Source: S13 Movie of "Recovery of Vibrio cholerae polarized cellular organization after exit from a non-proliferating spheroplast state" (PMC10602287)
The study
V. cholerae is normally a curved rod. In L-arabinose it becomes a non-proliferating, wall-deficient sphere (spheroplast). The authors wash the L-arabinose away, place the cells on M9 minimal medium agarose pads and film them, to study how cell shape and internal organization are set up and which cell-wall synthesis machineries take part.

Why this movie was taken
It follows PBP1a, the major bifunctional peptidoglycan (cell-wall) synthase of V. cholerae. Strain EGV623, derived from N16961, carries a functional C-terminal PBP1a-sfGFP fusion in place of the native gene. No antibiotic is mentioned for this movie; 30°C. Left panel: bright-field, reconstructed from a stack of 32 images. Middle: PBP1a-sfGFP (green), one focal plane. Right: apparently an overlay of the two, with bright-field shown in blue (not stated in the paper). One frame every 5 min, 120 frames; no clock or scale bar is visible in the frames seen.

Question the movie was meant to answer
Where is PBP1a in the cell after L-arabinose removal, and does its distribution change over time or relate to any change in cell shape?

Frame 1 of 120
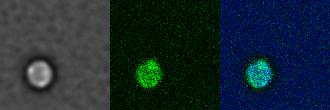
This spheroplast of *Vibrio cholerae* has lost the wall that normally makes the bacterium a curved rod, and it is starting recovery as a sphere. In walled Gram-negative cells, a thin peptidoglycan mesh in the periplasm, between inner and outer membranes, bears turgor and holds shape. Two kinds of machinery build it: the elongasome, guided by MreB along the sides, and the divisome, guided by FtsZ at mid-cell, while class A synthases such as PBP1a polymerise and crosslink glycan strands, partly independently, and are thought to fill and repair the mesh. PBP1a is anchored in the inner membrane with its catalytic domains in the periplasm, so the C-terminal sfGFP should sit on the periplasmic side. With L-arabinose washed away, the experiment asks whether PBP1a takes up particular sites as shape is rebuilt.

At this point the cell is nearly round, with no pole, bend or constriction. PBP1a-sfGFP is already present and spreads across the whole cell, without a clear rim, band or stable focus; the slightly stronger patch near one edge is within the noise. PBP1a is therefore probably dispersed over the envelope, although one noisy plane through a small sphere cannot separate membrane from interior signal. Signal also reports the protein's location, not its activity.

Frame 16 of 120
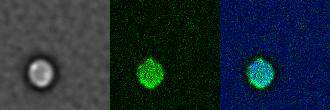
Over these 75 minutes the spheroplast stays in a lag: it remains nearly round, with little net growth and no protrusion, elongation or constriction. Arabinose removal therefore does not produce an immediate return to rod shape. The cell is probably restoring metabolism and perhaps starting to rebuild its peptidoglycan. A thin or patchy new mesh would be invisible here, and one laid down evenly around a sphere would not by itself create a long axis.

PBP1a-sfGFP persists at broadly similar levels and stays distributed over the cell. Stretches of the edge sometimes look brighter, including one side that recurs at several time points, but their extent and position vary, so they do not establish a stable synthesis zone. The edge signal fits an inner-membrane protein, with the interior signal probably including blur from membrane above and below the focal plane. So far PBP1a marks no future pole or division site, though it could still be working throughout the envelope.

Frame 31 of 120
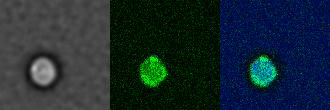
The spheroplast is still in a shape lag about 150 minutes into the movie, but it is not idle: its outline has enlarged by roughly a tenth since the start while staying slightly oval, with no sustained elongation or constriction. Metabolism and envelope growth have therefore resumed, at a slow pace, before any rod form returns. Walled *V. cholerae* would probably have divided at least once by now, so the delay suggests that a sphere without an existing wall to extend must first restore enough connected mesh, and probably a direction for growth, before it can build a rod.

PBP1a-sfGFP persists around the envelope at broadly similar levels, so its amount probably keeps pace with the growing surface. The edge is intermittently clearer, as expected for a membrane-anchored synthase. One small edge region repeatedly looks pointed and PBP1a-rich, including now, but it weakens or broadens in between and bright-field shows no matching protrusion. It could be a small envelope bulge, or uneven signal in a single noisy plane. It does not yet show PBP1a choosing a growth site; diffuse synthesis or repair remains possible.

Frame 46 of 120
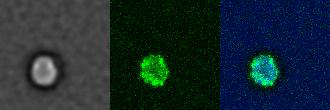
The spheroplast is still close to round about 225 minutes into the movie, but its first asymmetry now appears. From about 200-205 minutes one flank flattens in bright-field while the other flanks keep moving outward, and a faint arc remains outside the flat part, as if the cytoplasm were parting from the outer envelope there. In other cells of the same study, a periplasmic marker shows a widened periplasm lying on one side from the start, and the cell flattens on that side. The same is probable here, so the direction of recovery may be inherited from an off-centre periplasm rather than chosen by a synthase. The cell also keeps growing: its outline is about a fifth larger than at the start.

PBP1a follows the flattening rather than leading it. Its edge signal on that flank is unchanged at 200-215 minutes and only begins to rise around 220-225, among several uneven patches elsewhere on the rim and above a somewhat dimmer centre. The pointed PBP1a-rich region I flagged earlier recurs for part of this interval, then fades, which weakens the idea of a fixed growth site there. Having the synthase in the envelope is not enough to set an axis.

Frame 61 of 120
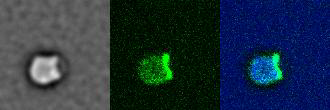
The spheroplast becomes strongly polarised in this interval. PBP1a gathers along the flank that had already begun to flatten, and that flank then folds inward, leaving two protruding corners. Enrichment on the flank is clear by about 230-235 minutes; several PBP1a patches elsewhere, including a small bud-like one on the opposite side, give way to a continuous band by about 260 minutes. Clear indentation follows by about 290 minutes. By 300 minutes the notch is deeper and PBP1a is strongest at the corners.

The band forms as signal on the opposite side falls by roughly a quarter to a third, with no clear rise in total signal, so existing PBP1a probably diffuses through the membrane and is captured here. Because the first flattening came before the band and the deep notch after it, PBP1a may respond to the changed membrane or periplasm and then help build wall that deepens the fold; membrane folding could also add brightness. The faint arc spanning the notch is probably the outer membrane over a widened periplasm: in other cells of the study with periplasmic mCherry, the same notch is filled with that marker. The cell is polarised, but not yet a rod or dividing.

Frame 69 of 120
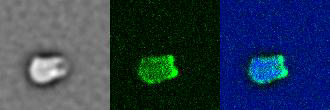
The cell has begun to elongate along one axis, with the PBP1a-rich flank as its leading end. Over 40 minutes it lengthens by roughly 15-20% and narrows by nearly a tenth, slowly at first and more clearly toward 340 minutes. Part of this elongation is therefore reshaping of the sphere rather than added volume. The opposite side stays rounded, while the flanks behind the PBP1a band straighten, so the early asymmetry has become a growth axis.

PBP1a-sfGFP stays at this advancing end, strongest at one corner, which now bulges ahead of the other. This fits local wall synthesis driving extension, although insertion along the flanks, perhaps MreB-guided, could push the same end outward. The rest of the envelope regains a little signal, so PBP1a is slightly less exclusively polarised than at 300 minutes, through redistribution or new synthesis.

The cytoplasm is closing around its widened periplasm. The two lobes advance on either side, and the bright-field notch narrows to a small dark pocket near the tip. In other recovering cells of this study, the same dark pocket is filled by a periplasmic marker, so this is probably engulfment of periplasm by the cytoplasm rather than a focus change. There is no mid-cell constriction.

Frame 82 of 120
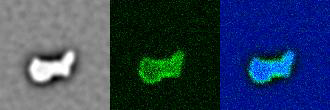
PBP1a leaves the leading end while the cell finishes enclosing its widened periplasm. At 345-360 minutes the band lies just beyond the dark pocket, where the two lobes meet at the leading end, while the pocket itself is much dimmer; PBP1a-sfGFP is therefore on membrane rather than free in the periplasm. The band retreats toward one corner by 370 minutes, shrinks to a weak tip focus by 385 and is gone by 395. Signal over the rest of the cell rises as the band fades, which argues against bleaching or simple degradation and fits PBP1a release and spreading.

The pocket disappears by 385 minutes, together with the band. In another cell of this study, periplasmic marker spreads from the pocket into a thin layer around the tip at the matching stage, so the widened periplasm is probably being flattened back to a normal one. Unfolding of crowded membrane could explain some of the lost brightness.

The corner that held PBP1a longest grows into a narrow arm, while the corner that bulged ahead has not grown out so far. The arm's clearest extension accompanies PBP1a loss, so continued enrichment is not needed; dispersed or other synthases could continue. A broad waist forms ahead of the rounded rear without a PBP1a band, more like a narrower outgrowth than division.

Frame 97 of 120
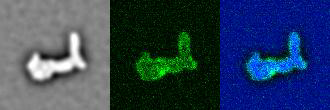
The cell is now building rod-like branches. From about 405 to 480 minutes the narrow arm extends steadily at nearly constant width and swings more upright, while the connecting body lengthens and slims. This fits wall insertion along a cylinder, perhaps MreB-guided. PBP1a spreads through the arm; its tip is often somewhat brighter than the shaft, but the difference comes and goes from frame to frame, so the tip is at most weakly enriched. The opposite corner of the leading end also sprouts a short stub. The rear stays swollen, with one corner sharpening.

PBP1a gathers a second time, now along one flank of the connecting body. Enrichment begins near 430 minutes, peaks around 455, then shrinks to a patch where this body meets the swollen rear. PBP1a is probably recaptured where wall is being remodelled, perhaps attracted by the inward-curving envelope; in *E. coli*, MreB favours such curvature. Early divisome assembly is possible, but the patch is one-sided and no deep constriction has formed.

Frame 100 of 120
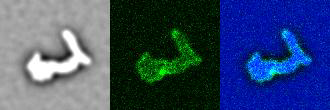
The branched cell keeps reshaping, mainly at its fork. Over 15 minutes the arm swings past upright and leans back over the connecting body by about 30°, half of this in the last 5 minutes, until it lines up with the opposite stub. The two now look like one nearly straight rod joined at its side by a connecting body that curves up into it. The distance between their tips grows by roughly a tenth, partly by straightening. Uneven wall insertion around the fork could turn the arm this way, as could drag against the agarose as the branches lengthen.

PBP1a stays captured in the inward angle where the connecting body meets the swollen rear. The patch persists while the fork moves, and no matching focus marks the fork, so PBP1a enrichment does not simply follow the fastest shape change. It remains one-sided with no deepening constriction, so division is still unproven. The arm tip is brighter than the shaft in two of these frames, including the latest, and almost even in between, so any polar enrichment is weak and intermittent.

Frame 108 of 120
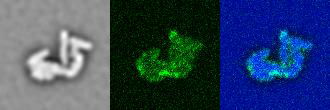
The cell completes what looks like a division: the arm separates from the branched body as a rod. It keeps lengthening gradually until about 530 minutes, when a neck appears at its base beside the fork, and by 535 it lies across the inner side of the connecting body. Its base shifts farther than its tip while its length barely changes, which suggests severing and release from the strained fork; a sharp fold at a remaining thin link is less likely. Divisome-driven constriction is probable, although the earlier saturated bright-field may have hidden a slower start.

PBP1a shows no obvious focus at that neck. Its main patch stays where the connecting body meets the swollen rear, later spreading along that flank, so strong enrichment did not mark this separation site. The arm tip is brighter than the shaft in most frames, so a weak polar enrichment is likely.

The rear corner grows into a short protrusion, while a dim gap near the fork hints at another constriction. Rods are thus emerging piecemeal from the misshapen cell.

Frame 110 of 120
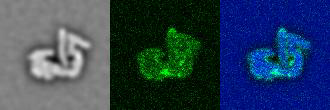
The misshapen rear is now being remade into a rod-like branch. Over 10 minutes its protrusion swings down through roughly 20° about its outer corner, until it lies almost flat above the rear and reaches toward the separated rod, with little measurable gain in length. Rotation this quick is probably a mechanical response at a bent, strained base, perhaps driven by uneven wall growth there or by crowding against neighbouring branches. PBP1a brightens the outer flank near that corner at first, then fades while the swing continues, so sustained enrichment is not needed for the turn.

PBP1a keeps its strongest patch where the connecting body meets the rear, but its extension along the flank contracts and leaves only weak, changing spots, so the spreading I described was not lasting. The patch has still produced no deep constriction. The separated rod stays across the body and keeps its weak PBP1a-rich tip. The dim gap beside the fork persists without a second separation.

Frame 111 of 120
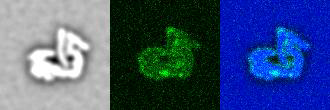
The rear's protrusion completes its swing and now seems to reach the side of the separated rod. Its PBP1a-sfGFP outline closes most of the opening that remained between them 5 minutes ago, enclosing a small cell-free space. The change probably combines further turning at the strained base with some growth. Contact would not mean fusion: each branch should keep its own envelope, and the overlap may be only optical, since bright-field is saturated here. If they do touch, crowding could start to steer the branch.

PBP1a keeps its strongest patch where the connecting body meets the rear, with a smaller spot farther along the outer flank holding its place. That spot is more stable than the "changing spots" I described, though still weak. Neither site has deepened into a constriction. PBP1a shows no new enrichment at the protrusion's tip, so dispersed synthase or other machinery could support whatever growth occurs there. The rod's tip signal weakens, within its usual flicker.

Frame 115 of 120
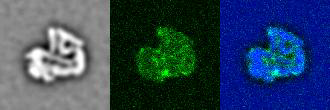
The recovering cell folds into a compact cluster as its branches crowd together. The separated rod's outer tip jumps toward the rear by about one rod width within the first 5 minutes, then holds its place, while over 20 minutes the stub side closes in, leaving a small enclosed gap by the fork. The opening between rear and connecting body narrows to slits beside a thin, oblique bar. This bar is probably the rear's protrusion, now slanting inward and pressing past or against the rod's lower end; it could instead include part of the rod, since only the rod's upper half remains distinct. The cluster's outline grows by nearly a tenth, so continued growth in a confined space probably drives this packing, with the rod's jump as a sudden yielding to that push. The less saturated bright-field also reveals boundaries that may already have existed.

PBP1a-sfGFP stays strong where the connecting body meets the rear and is compact at the end, beside a slight outer notch. Local wall remodelling or one-sided septation is possible, but the junction has not separated. The rod-tip enrichment persists, the outer-flank spot weakens by the end, and a brief patch near the stub fades, so PBP1a does not track this movement.

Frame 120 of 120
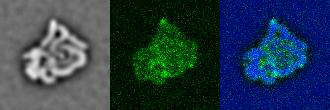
The crowded cluster snaps into a tighter spiral, then keeps that arrangement while it goes on growing. Within one 5-minute step, the fork end of the connecting body slips inward beneath the stub-side branch, while the separated rod tilts and is pushed outward; over the next 20 minutes the branches hold their places but the cluster's outline enlarges by about 14%. So fast a shift suggests stored growth stress being released, probably as a remaining link at the fork broke. The dark boundary now running beside the stub-side branch supports a second separation, although overlapping branches could look similar. The oblique bar is no longer recognisable, so I cannot confirm that it was the rear's protrusion.

The rear begins to resolve into rod-width lobes: the notch at its junction opens into a second small gap with a hook-like lobe around it. PBP1a-sfGFP keeps a patch beside this gap, but it flickers and ends weaker, without proven separation. The weak rod-tip enrichment persists. Across recovery, PBP1a was mostly dispersed and concentrated transiently, most clearly after one flank had flattened and as it folded inward; later shape changes often proceeded without it. After almost 10 hours, rod-like branches have formed, but the rear remains misshapen.

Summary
A *V. cholerae* spheroplast rebuilds rod-like form in stages. Peptidoglycan normally bears turgor and holds shape; PBP1a, anchored in the inner membrane, polymerises and crosslinks it. For about 200 minutes after filming starts, the cell grows slowly but stays nearly round with PBP1a-sfGFP already present, so having the synthase is not enough to set an axis. It was probably rebuilding a load-bearing mesh, which cannot be seen here.

One flank flattens from about 205 minutes, PBP1a rises there from about 220-235, forms a continuous band by 260, and the flank is indented by about 290. The lobes then close around a dark pocket, which disappears by 385 minutes; the PBP1a band has dispersed by 395. In other cells of the study, a periplasmic marker fills this notch and pocket, so the cell is probably engulfing a widened, off-centre periplasm. A narrow arm then extends at nearly constant width, as expected for cylindrical wall growth, perhaps MreB-guided. It appears to separate as a rod by 535 minutes, probably through division. The remaining branches swing, crowd together and pack into a growing cluster, with a possible second separation near 575 minutes. At 595 minutes rod-like branches coexist with a misshapen rear, so shape recovery is incomplete.

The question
The movie answers partly. PBP1a-sfGFP is mostly distributed around the cell, probably in the envelope (frames 1–44), and its distribution does change. It gathers on one flank after that flank starts to flatten (frames 41–48) and forms a band before deep indentation (about frames 53–61). It stays at the advancing end, beyond the pocket rather than in it (frames 70–73), then disperses (about frames 73–80). A second patch forms where the connecting body meets the swollen rear (about frame 87 onward; frames 97 and 110) and is weaker by frame 120.

The first enrichment is linked in place and time to the inward folding and first elongation, but arm extension, swinging and the apparent division proceed without strong PBP1a foci. Cause is not shown: this is one cell, one noisy plane, and location rather than activity. In another movie of the study, a sphere treated with cefsulodin, which inhibits class A synthases (PMC8092314; in *E. coli*, PBP1a more than PBP1b, PMC3490869), enlarges and flattens on one face but never becomes a rod. Class A activity therefore seems needed for later steps, without showing that PBP1a's position matters.

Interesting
1. PBP1a gathers on a flank roughly 15–25 minutes after it begins to flatten, yet before the deep notch, while the opposite envelope dims. It may be captured by membrane facing the widened periplasm and then build wall there, or folded membrane may brighten the flank. The order is fairly likely in this one cell, the cause uncertain. Imaging PBP1a with a periplasmic marker, a membrane dye and a fluorescent D-amino acid, plus FRAP and a catalytically inactive PBP1a, would test this.

2. A one-sided PBP1a patch persists with interruptions for over two hours at the inward-curved rear junction without proven separation. It could be curvature-linked repair or a stalled, misplaced divisome. Persistence is fairly certain, identity unknown. Co-imaging FtsZ and MreB, and inhibiting each, would discriminate.

3. Branches turn abruptly, including the arm's release by 535 minutes and the shift near 575 minutes. Growth stress may be stored at bent or thin links and help sever them. The movements are clear, the mechanism speculative. Faster three-dimensional membrane imaging with a cytoplasmic FRAP test of connection, on softer and stiffer agarose, would show whether links break and confinement matters.

